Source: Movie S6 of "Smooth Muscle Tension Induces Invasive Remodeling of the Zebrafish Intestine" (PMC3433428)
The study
The authors use zebrafish larvae to test how the smooth muscle layer around the intestine affects the epithelium inside it. They compare wild-type larvae with meltdown (mlt) mutants, which carry a mutation in myh11, a smooth muscle myosin gene.

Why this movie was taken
It is the wild-type counterpart to time-lapse movies of mlt larvae. A live wild-type Tg(miR194:Lifeact-GFP) larva, anaesthetised with Tricaine and embedded in agarose at 28°C, is filmed by confocal microscopy from 74 h post-fertilization for 5 h. Lifeact-GFP (green) is a peptide that binds F-actin, expressed here in the intestinal epithelium; smooth muscle is not labelled. Single panel, sagittal view: in such scans the intestine appears as two apposing layers of epithelial cells, with apical sides facing the lumen between them and basal sides facing outward. One second of movie is 15 min real time; 100 frames, so about 3 min apart (calculated). No clock or scale bar is visible in the frames supplied; scale not given.

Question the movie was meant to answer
Where is F-actin located in wild-type intestinal epithelial cells, and does its distribution change over these hours?

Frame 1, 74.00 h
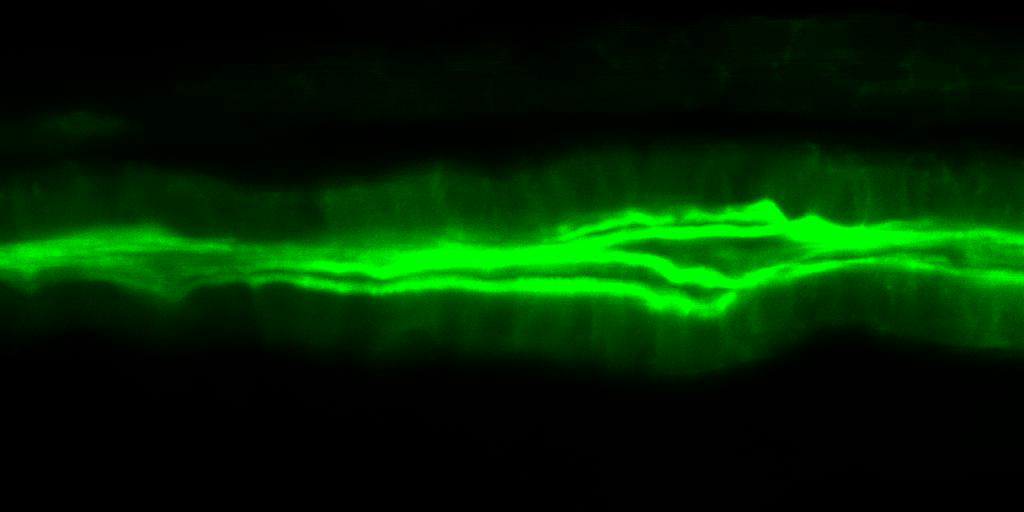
The intestinal epithelium here is a tube of polarised columnar cells, cut lengthwise so that two layers face each other across a narrow lumen, with an unlabelled smooth muscle layer around their basal sides. In intestinal epithelia generally, apical actin bundles support the microvilli, a terminal web and junctional belts anchor them, and thinner cortical actin lines the lateral and basal membranes. Smooth muscle surrounds this sheet and can load it mechanically, so the comparison with myh11 mutants asks whether altered muscle changes how epithelial cells organise actin. This wild-type larva sets the baseline, and the basal surface, nearest the muscle, is a key place to watch.

At 74 h the cells are strongly polarised: Lifeact-GFP is concentrated in intense bands along the apical surfaces, while cell bodies are dim, crossed by faint lateral lines that probably mark cell borders. The basal outlines undulate gently, without bright actin foci or protrusions at this resolution. The lumen is mostly a slit, widening locally into a small pocket. The apical bands double and bend there, probably because the apical surface is folded through the optical section. Apical signal looks saturated, so modest differences in actin there would be hidden.

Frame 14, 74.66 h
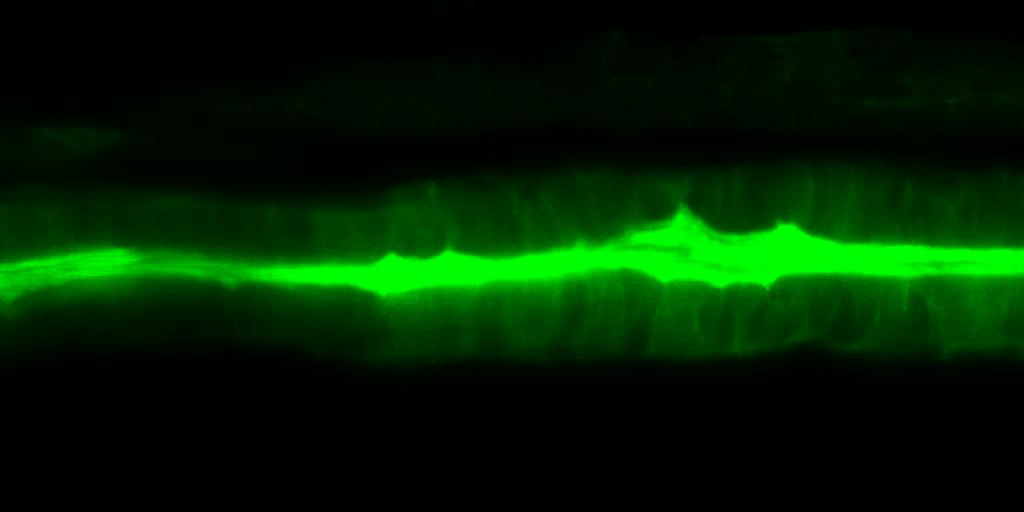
The intestinal tube is changing shape repeatedly while its cells keep the same actin polarity. The lumen pocket narrows, reopens to its widest at about 74.2 h, closes, partly reopens and is nearly shut again by 74.66 h, so this is reversible movement rather than a steady collapse. Early smooth muscle contractions or shifting luminal fluid probably drive it; Tricaine quiets skeletal muscle but need not abolish myogenic gut activity. Movement through the focal plane could contribute.

Beside the closing pocket one epithelial cell appears to divide. From 74.45 to 74.56 h faint cortical Lifeact-GFP outlines it while it bulges toward the lumen between two apical peaks. At 74.61 h an F-actin plate lies at mid-height between two profiles, clear of the apical band; 3 min later it has become a spike joined to that band and forked on its basal side. This order fits a cleavage furrow closing from basal to apical, though chromosomes are unlabelled. Smaller apical peaks may be grooves at cell borders where the surface buckles. The thicker apical signal need not mean actin assembly, because opposing bands now merge and are saturated. The basal surface has flattened but shows no bright actin foci or protrusions.

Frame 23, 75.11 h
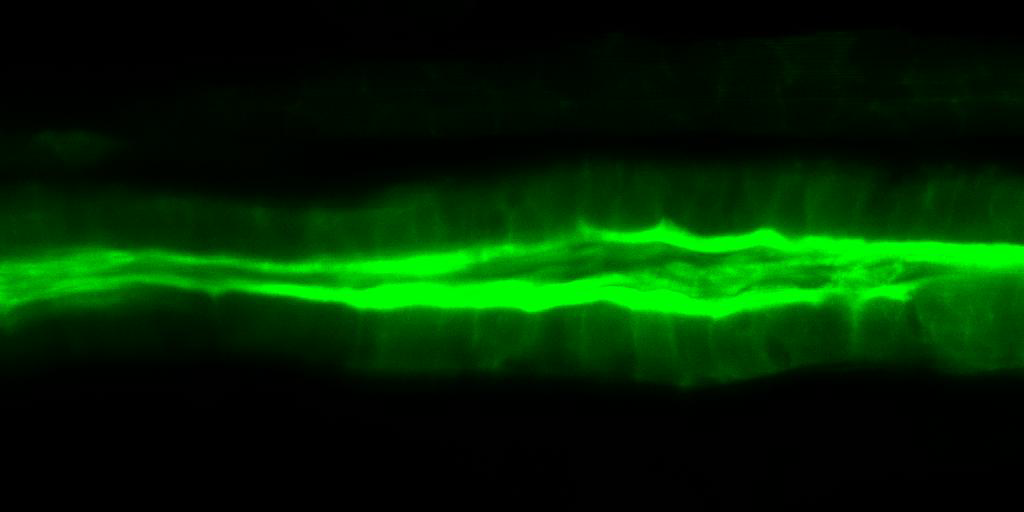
The lumen reopens along much of its length, and the epithelium accommodates this mainly by moving. The apical bands start to part by about 74.8 h, separate further by 74.91 h, press together again over part of the gut by 75.01 h, then spread widest within the next 6 min. This stop-and-start course fits intermittent muscle activity or shifting luminal fluid, though drift through the focal plane remains possible. One layer swings outward with its basal surface and its cells stay nearly the same height; the opposite basal surface hardly moves, and along the middle its cells shorten by about a tenth.

The spike at the presumed division becomes shallower over a persistent lateral line, as expected if the daughters build a new border and re-elongate. Further along the same layer, a domed cell flanked by two apical peaks shrinks at 74.76 h to a narrow notch against the apical band, which is gone by 74.86 h. That could be a furrow seen end-on, a cell leaving the sheet, or a focal shift. Once separated, each apical band is distinct and narrower, so much of the earlier thickening came from apposition. Wispy Lifeact-GFP between the bands is probably folded apical surface grazed by the section. The basal surface still shows no actin-rich protrusions.

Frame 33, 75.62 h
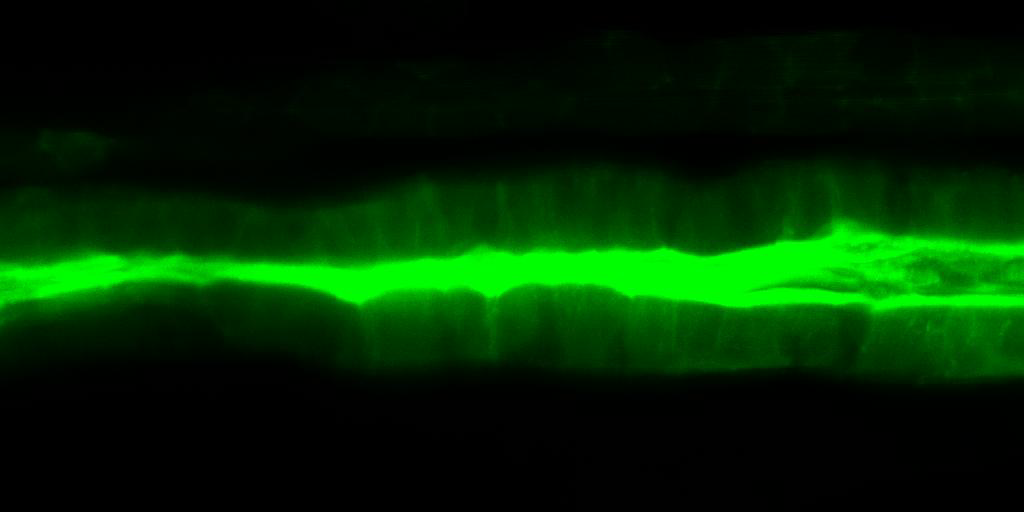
An epithelial cell appears to divide while the gut around it keeps moving. In the layer whose basal surface bowed outward earlier, a cell is rounded up against the lumen by 75.21 h, outlined by cortical Lifeact-GFP. By 75.36 h two smaller round profiles lie side by side there, with F-actin between them, probably a late cleavage furrow. By 75.46 h this has become a sharp spike joined to the apical band, and it then shortens to a notch over a faint lateral line, as expected if the daughters build a new border and re-elongate within the sheet. Chromosomes are unlabelled, so mitosis is inferred, but the sequence repeats the one near 74.6 h and links these apical grooves to division as well as to buckling.

The lumen narrows at 75.26 h, reopens, then closes along its middle by 75.62 h, merging the apical bands again; one end stays open. As it closes, the basal surface of the opposite layer dents inward and the cells under the dent become taller, which fits a local circular contraction of the unlabelled muscle. The basal surface forms no actin-rich protrusions, even beneath the dividing cell.

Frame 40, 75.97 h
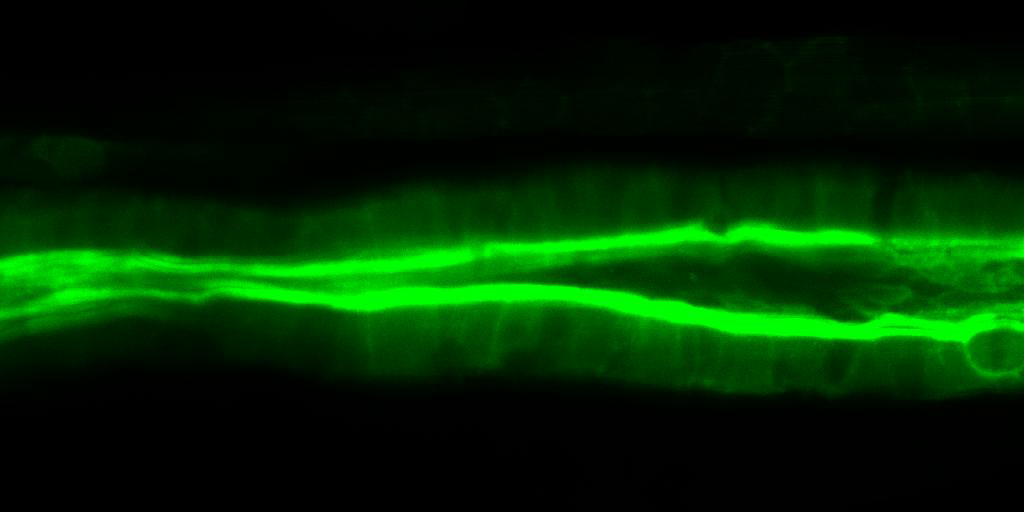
Two more epithelial cells appear to round up, probably for mitosis, as the tube keeps flexing. In the layer that divided earlier, cortical Lifeact-GFP curves around one cell by 75.82 h and becomes a nearly complete ring against the apical band by 75.97 h, partly cut off by the field edge. Its cortex is brighter than its neighbours' lateral borders, consistent with the actomyosin cortex that rounds mitotic cells. In the opposite layer, a faintly outlined round profile dents the apical band toward the lumen from about 75.82 h, narrowing to a small notch by 75.97 h. No furrow is visible in either, so division is inferred; the second cell may simply be leaving the focal plane.

The lumen reopens, partly closes twice, then opens widely at 75.97 h. The earlier division notch flattens while its lateral line persists, supporting a new border between daughters. The basal surface still forms no actin-rich protrusions.

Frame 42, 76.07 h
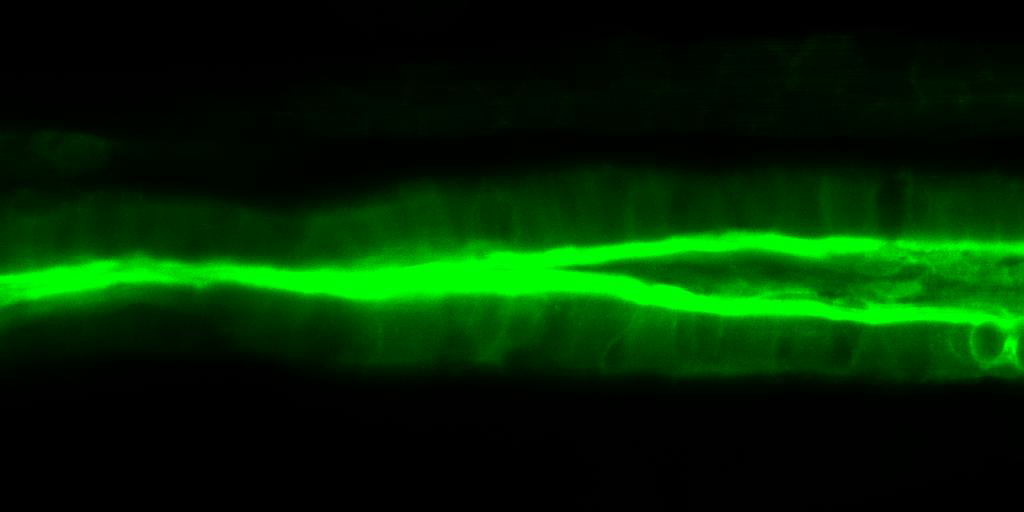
The cell that had rounded up against the lumen now appears to be dividing. Its large cortical Lifeact-GFP ring persists at 76.02 h. Three minutes later a smaller ring lies there, with a bright F-actin patch on the side facing the field edge. This is probably an actomyosin furrow separating one daughter from a sister largely out of view, which strengthens the earlier mitosis reading, although tissue shift or a change of focal plane could also alter the profile. In the opposite layer, the rounded cell's remnant is a tiny notch at the apical band at 76.02 h and gone by 76.07 h, while the sheet beside it stays in view. A furrow seen end-on as it closes at the apical side, or a cell leaving the sheet, would fit; no daughters or shed cell are visible, so its fate is open.

The lumen first narrows around the wider pocket, then by 76.07 h it shuts along the other half, where the apical bands merge. The layer containing the dividing cell moves inward with its basal surface, keeping nearly the same height, as expected if contraction or a loss of luminal fluid displaces the sheet. The basal surface still shows no actin-rich protrusions.

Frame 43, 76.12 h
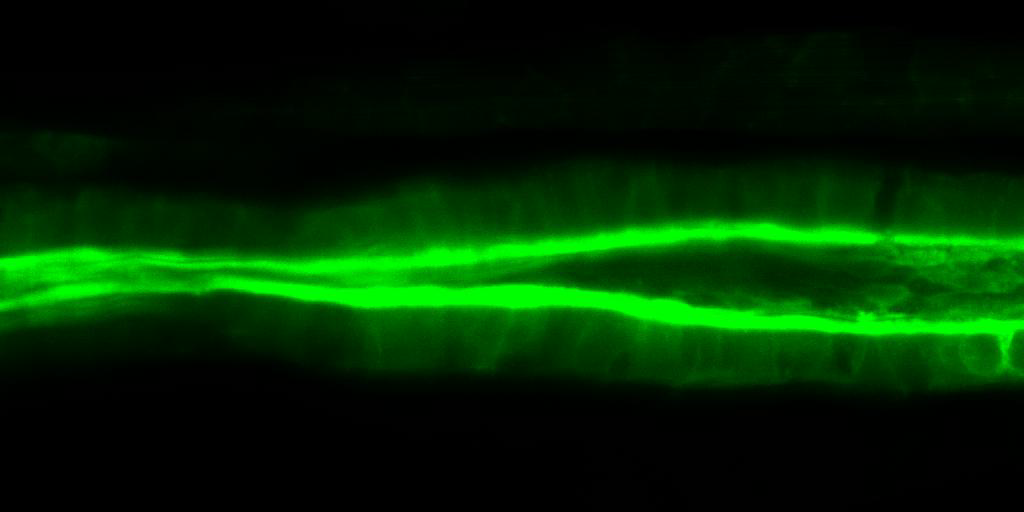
The rounded cell at the lumen now looks like a pair of daughters in late cytokinesis, which strengthens the previous note's furrow reading. Two round profiles lie side by side, and the F-actin patch seen 3 min ago on one side of the ring has become a bright Lifeact-GFP wedge between them, continuous with the apical band. The earlier division passed through a similar spike before a lateral border appeared. In other columnar epithelia, the furrow often closes toward the apical side, keeping daughters attached at the lumen, and this wedge fits that pattern, though its closing direction is not resolved.

Meanwhile the lumen reopens along most of its length. The merged apical bands part, with thin strands between them where they remain close, probably folded apical surface. The dividing cell's layer swings outward with its basal surface at nearly unchanged height, reversing its inward movement within 3 min. This again fits intermittent muscle activity or shifting fluid, and no basal actin-rich protrusions appear.

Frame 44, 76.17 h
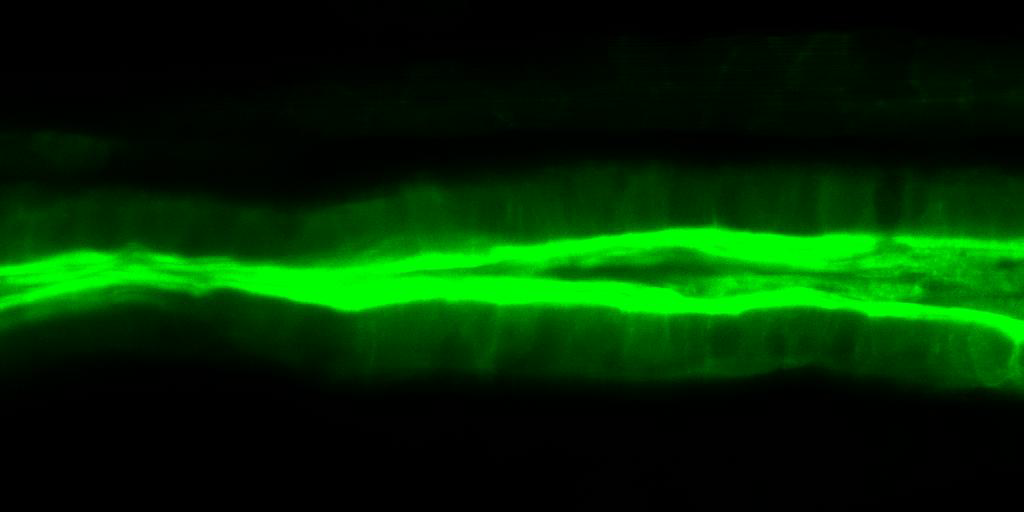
A short stretch of the gut wall has pushed inward, as expected if circular smooth muscle contracts locally. In the layer with the dividing cell, a basal indentation lies almost directly beneath an apical bulge into the lumen. The apical surface moves in at least as far as the basal one, so the cells are displaced without thinning, perhaps becoming slightly taller. The opposite basal surface hardly moves, so the squeeze looks one-sided in this section. This basal dent makes passive fluid loss alone a less likely cause, but muscle is unlabelled and drift remains possible.

The wide lumen narrows and the apical bands merge along its middle. The opposite band thickens within 3 min, probably because folded apical surface is grazed obliquely, given its saturated signal and blurred luminal edge. The presumed daughters shift toward the field edge, so completion of cytokinesis cannot be followed. No basal actin foci or protrusions appear, even at the dent.

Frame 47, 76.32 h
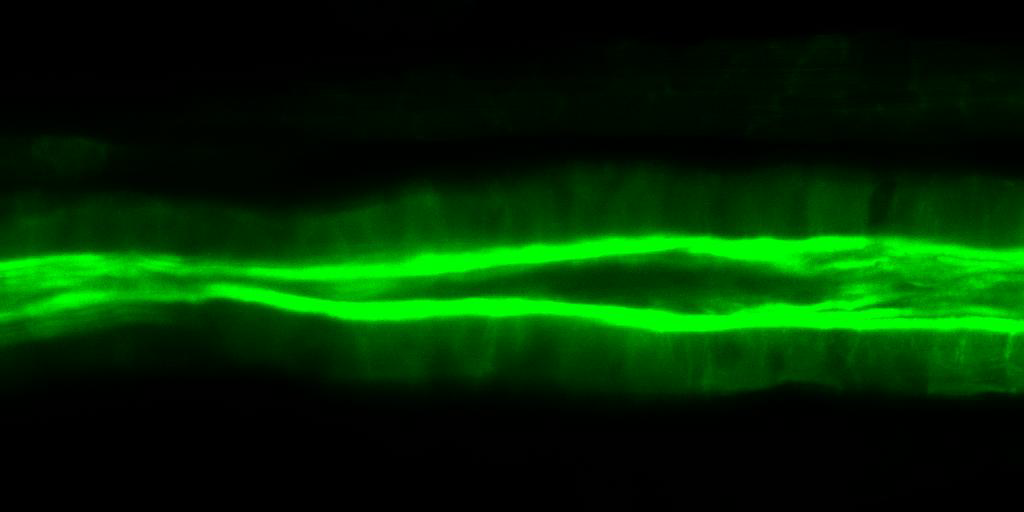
The lumen closes further along its middle, then reopens there. By 76.22 h the apical bands have merged over a longer stretch while the pocket beside it widens slightly, and this lasts about 3 min more. By 76.32 h the middle is open and both bands are narrow and separate. Fluid squeezed along the tube and then returning would fit, as would local muscle relaxation. A dim cell in the opposite layer, probably one expressing little reporter, keeps its position but tilts, so the tissue deforms and does not simply slide along the gut.

The basal dent flattens by 76.22 h, and a shallow one appears near the same site at 76.32 h, with the lumen open. This weakens the earlier link between denting and luminal squeeze. A round daughter profile remains at the field edge at 76.22 h, then is lost; the lateral line there later could be a new border, but its identity is uncertain. Apical actin polarity persists, without basal actin-rich protrusions.

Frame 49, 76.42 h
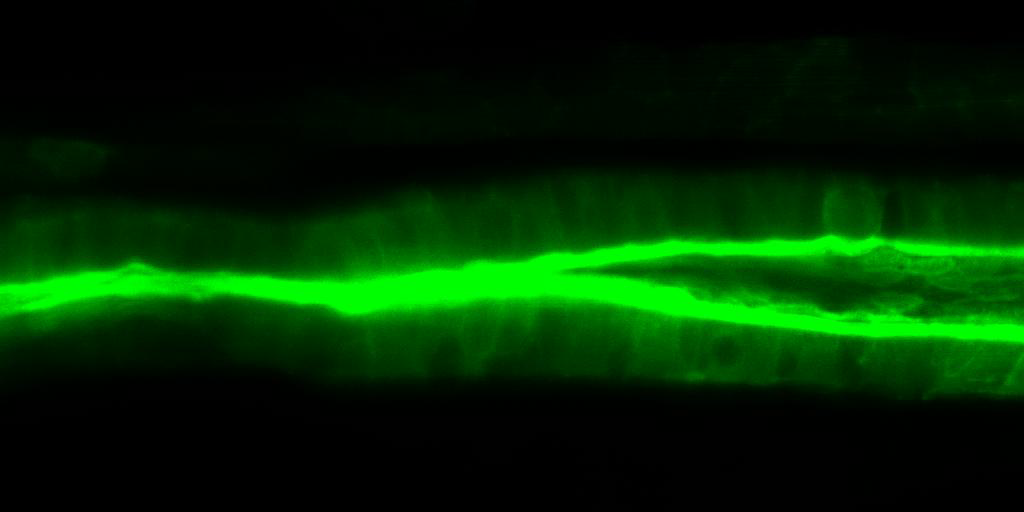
An epithelial cell beside the dim, low-expressing cell rounds up, probably to enter mitosis. It is still columnar at 76.37 h, with slightly brighter sides than its neighbours, but within about 3 min it becomes a round profile against the apical band, outlined by cortical Lifeact-GFP. This fits a stiffening actomyosin cortex while apical contact is kept. Small apical peaks now mark both its edges, as expected if junctions stay attached to a cell whose surface bulges between them. No furrow is visible, and a focal shift could exaggerate the change.

Meanwhile the lumen shuts along its middle and widens slightly at its open end, as if contents were displaced that way. In the layer opposite the rounding cell, the apical surface moves inward while the basal surface hardly shifts and its shallow dent flattens. These cells appear to become taller here, qualifying the earlier view that the layers mainly move at constant height. No basal actin-rich protrusions appear.

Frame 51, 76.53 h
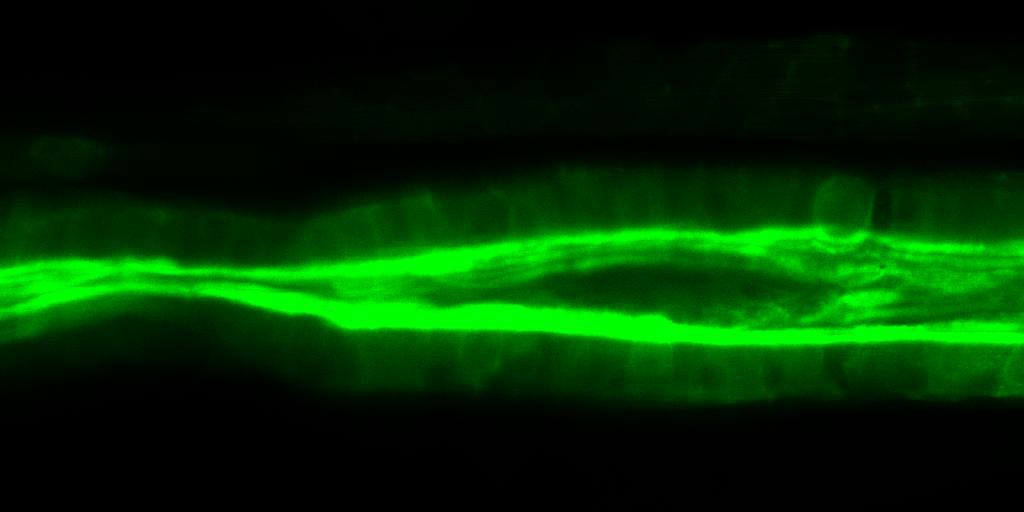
The lumen reopens from its already open end toward the closed middle, as if returning contents or relaxing muscle part the two epithelial layers. The opening advances by 76.47 h, and 3 min later the apical bands are separated even along much of the narrow stretch. Along the middle, both apical surfaces move outward further than their basal surfaces, so the cells become slightly shorter. This fits the earlier hint that they grow taller on closure: the sheet both shifts and changes height.

The cell beside the dim neighbour looks less round at 76.47 h, then forms its clearest cortical Lifeact-GFP ring at 76.53 h, bulging toward the lumen. This strengthens the mitotic rounding reading, though the dip suggests focal movement also affects its profile. The dim cell now appears as a thinner sliver, perhaps squeezed by it. No furrow is visible.

Apical strands and a bright tangle below the rounded cell are probably obliquely cut folds. No basal actin-rich protrusions appear.

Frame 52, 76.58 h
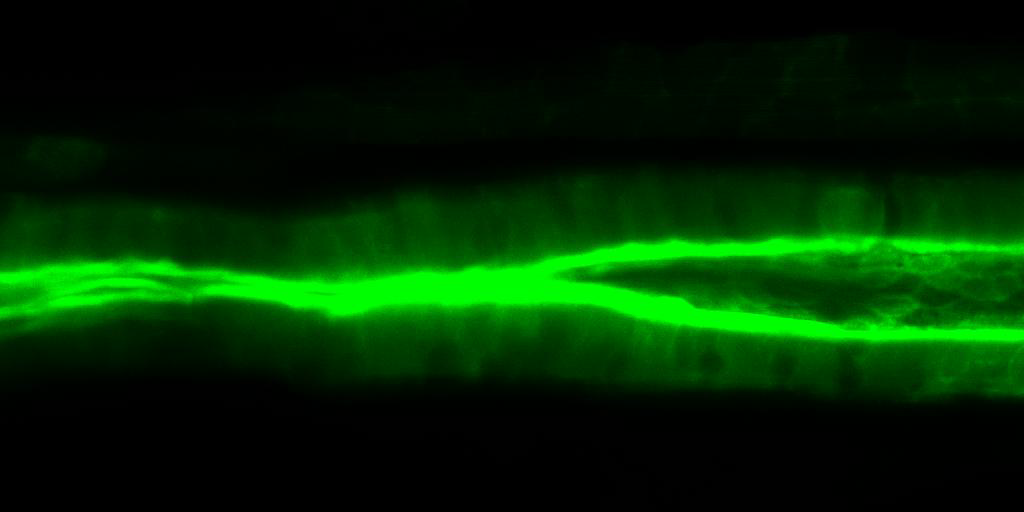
The gut wall squeezes its middle shut again within about 3 min, while its open end keeps nearly the same width. Along the closing stretch both apical surfaces move inward, and the boundary between merged and separate bands is now a sharp fork. The basal surfaces move less, so cells in both layers appear taller, most clearly in the layer with the rounded cell. This supports height change as part of closure, as expected if circular muscle narrows the tube, although fluid shift remains possible. The open end does not visibly widen, so displacement of contents toward it is not supported here.

The rounded cell's cortical Lifeact-GFP ring fades, its bulge into the lumen flattens and its outline becomes wider along the sheet and squarer. No furrow or daughters appear. Elongation before cleavage would produce this change, but a small focal shift is possible because neighbouring borders blur too. Within the open lumen, a faint mesh replaces the tangle, probably apical cell borders grazed en face. No basal actin-rich protrusions appear.

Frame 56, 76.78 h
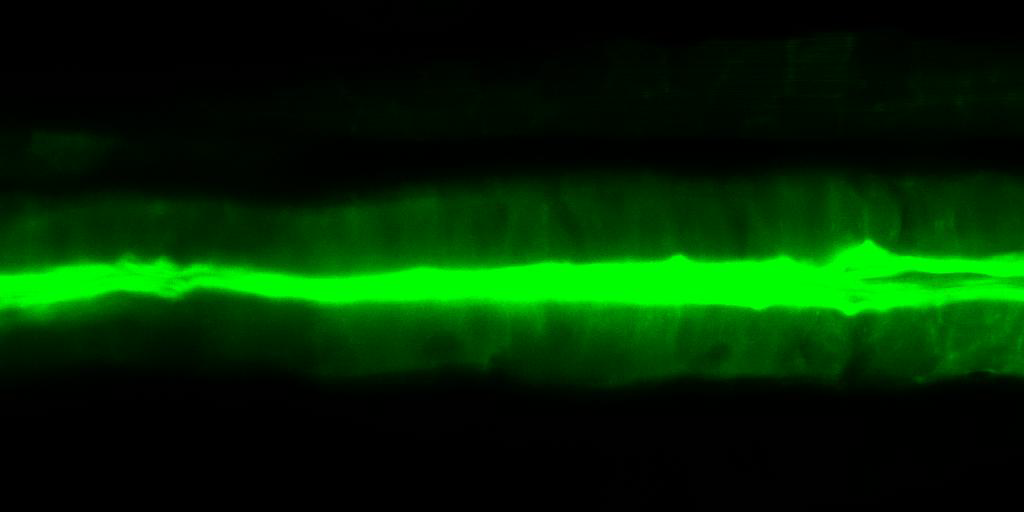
The rounded cell beside the dim neighbour now appears to divide. Between 76.58 and 76.63 h a Lifeact-GFP spike, forked on its basal side, appears at the middle of the former ring. By 76.68 h a round profile flanks it on each side, and the spike then shortens to an apical peak beneath a faint lateral line that persists at 76.78 h. The fading, widened ring therefore probably marked the approach to cytokinesis. The fork fits a furrow that has closed toward the lumen, with the daughters' cortices diverging basally, and repeats the earlier divisions' sequence. The lateral line is probably their new border.

Meanwhile the open end narrows until 76.68 h, partly reopens at 76.73 h, then shuts within about 3 min, leaving a thin slit. Both apical surfaces move inward more than the basal ones, so cells again become taller, by about a sixth, as expected with circular squeezing or fluid loss. The merged apical bands need not contain more actin. No basal actin-rich protrusions appear, even beneath the daughters.

